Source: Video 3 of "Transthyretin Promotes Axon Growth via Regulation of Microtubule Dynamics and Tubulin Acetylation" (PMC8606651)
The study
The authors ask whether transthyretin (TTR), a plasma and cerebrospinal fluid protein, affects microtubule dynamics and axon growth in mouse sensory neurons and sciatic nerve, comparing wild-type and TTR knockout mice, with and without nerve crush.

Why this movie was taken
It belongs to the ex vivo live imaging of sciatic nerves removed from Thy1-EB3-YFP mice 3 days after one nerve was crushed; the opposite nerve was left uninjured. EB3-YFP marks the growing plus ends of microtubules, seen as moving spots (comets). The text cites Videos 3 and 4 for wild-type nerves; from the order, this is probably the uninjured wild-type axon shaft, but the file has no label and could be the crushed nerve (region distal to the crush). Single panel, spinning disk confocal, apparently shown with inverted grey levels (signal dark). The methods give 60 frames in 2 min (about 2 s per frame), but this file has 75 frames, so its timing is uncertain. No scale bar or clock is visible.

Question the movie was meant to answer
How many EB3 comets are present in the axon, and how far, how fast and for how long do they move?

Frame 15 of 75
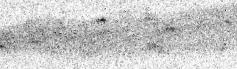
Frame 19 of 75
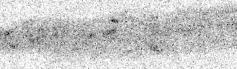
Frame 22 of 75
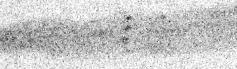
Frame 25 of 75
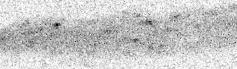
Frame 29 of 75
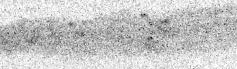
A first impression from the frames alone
Several short growth runs may be one plus end growing for about 45 frames with pauses. The notes treat the frame 13 growth start, the end that slows and resumes (25-32), the 'possible return' (37-43) and the axon-edge end that leaves the field (45-58) as separate or doubtful runs. On the contact sheets they lie on one smooth margin path, at my rough estimate almost four axon diameters long. Each reappearance is about where the earlier mean pace predicts. If it is one end, growth with repeated EB3 loss and recovery lasts two to three times longer than the 15-20 frames in the summary. Comet counts would then overstate the number of growing microtubules and understate their persistence. The alternative, several ends successively using one track, would also be of interest.

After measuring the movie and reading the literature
One microtubule end grows on through fading spells
Short growth runs seen at the edge of one nerve fibre are most likely a single microtubule tip that kept growing for at least 33 frames, probably 41, while its fluorescent marker faded several times and its advance clearly slowed in two of the four fades.

What cannot be tested comes first. The movie has no tubulin label and no z-stack, so the cause of each fade (pause, brief shrinkage and rescue, or loss of focus) is unknown. The authors' scored traces are not published, so inflated comet counts remain untested.

The observation itself holds. After drift correction, a kymograph along the curved margin shows one line from frame 13 to about frame 56, 130 px long. A comet is detected in 34 of 44 frames, with four gaps. Signal in 6 of 10 gap frames is at background, so continuity rests on place and timing.

That continuity depends partly on linking rules. Of nine settings, four carry the chain to frame 56, three to frame 45-46, one to 39, and two strict ones only to 33. In each, the reach exceeds time-shuffled tracklets (p 0.019 or less; 0.002 or less in seven of nine). One end to frame 33 is about 90% likely and to frame 53 about 80%. From frame 50 a brighter neighbour converges, and after 54 identity is unsafe.

Does growth slow in the gaps? In two of four gaps the advance is smaller than in any equally long unbroken window of the same chain; one is borderline and one is ordinary. Brightness does not significantly predict pace within this chain (p=0.17). Across all four nerve movies gaps are slower than their flanking runs in 96 of 114 joins, but joins made by chance are slow as well, and raw medians do not differ from them (P 0.15-0.43). Subtracting the expected chance joins leaves slower gaps in all four movies, weakly in Video 6. I read this as moderate support for slowing with EB3 loss, not proof.

Restarts in place exceed chance in 4 of 4 movies (19-34% of ends against 2-6%). Long single runs do not convincingly repeat: loosely linked shuffled peaks produce similar durations, so I withdraw that argument.

The paper already prints this event. Fig. 2D 'WT uninj' is this axon, and its kymograph contains the near-continuous line, which also identifies Video 3. The passages found do not discuss it. The chain is about four times the mean comet length; its first unbroken run is near the mean.

EB loss as a sign of pause or catastrophe and bridging of interrupted tracks are established. What is left is one measured example in uninjured adult mouse nerve, useful as a caution when comets are counted.

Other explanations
(1) Several ends using one track in succession, about 15% to frame 53. For: strict lateral linking stops at frame 33; most gap frames lack signal; other comets use the margin band. Against: restarts 2-4 frames after each loss at the expected place, shuffles p 0.002 or less in 7 of 9 settings. (2) End leaving the thin focal plane while growing steadily: not tested. Plausible for gap 49-52 (ordinary pace) and possible for 33-37 (borderline); unlikely for the two slow gaps. About 40% that it explains at least one gap, about 10% that it explains all. (3) Catastrophe and rescue within 2-3 frames: not separable from a pause. (4) Detection noise: may explain single missed frames and part of the gaps; the within-chain brightness-pace relation is not significant. (5) Swap with the converging comet: real risk from frame 50, serious from 54. (6) Drift: excluded, about 0.02 px/frame and vertical.

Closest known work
Nearest: PMC8606651 (source, opened) prints the same line in Fig. 2D without comment. Nearest outside it: PMC8284659 (opened, passages): mouse neuron MACF43 comets at 2 s intervals tracked with plusTipTracker, maximum gap eight frames, so bridging interrupted comets is standard; no single long run described in the passages read. PMC9550224 (opened, passages): in fly axons loss of EB1 from the tip means catastrophe or pause, checked with a tubulin marker; growth about 1.2-2.1 um per cycle. PMC5383399 (opened, passages): in vitro pauses identified by loss of mCherry-EB3 (mean about 21 s, KIF21B-induced, usually followed by catastrophe); here losses are shorter and growth resumes. PMC4962100 (opened, passages): catastrophe and rescue frequencies from EB1 in human axons. PMC5397401 and PMC12876149 (opened, passages): EB3 tracking in sensory neurons, no gap-spanning event seen. PMC8606533 (opened, passages): EB3 profiles and growth in cultured cells. PMC6692109 (abstract only). Left as new: only one measured example in intact adult mouse nerve.

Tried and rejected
Came out against or empty: (a) raw gap medians against chance-join medians, no difference in 4 of 4 movies; (b) longer durations after four-frame linking, reproduced by frame-shuffled peaks, so withdrawn as evidence; (c) strict lateral linking (2.5 px) breaks the chain at frame 33; (d) brightness-pace in this chain not significant, although the mean over long tracks is positive in all 4 movies (rho 0.22-0.42, n=12-37 tracks); (e) my earlier pooled p=0.0007 for gap pace treats steps as independent and hides that 1 gap is ordinary and 1 borderline. A faint slower comet running ahead at frames 12-26 was sought: 7 units against 38 for the real comet, about 1 robust SD; not supported. Control: blanking 2-4 frame spans in unbroken tracks gives medians 3.5, 4.0, 2.75, 3.7 px/frame, so missing frames alone do not lower pace. Cannot be run: tubulin label, z-stack, faster imaging, authors' traces.

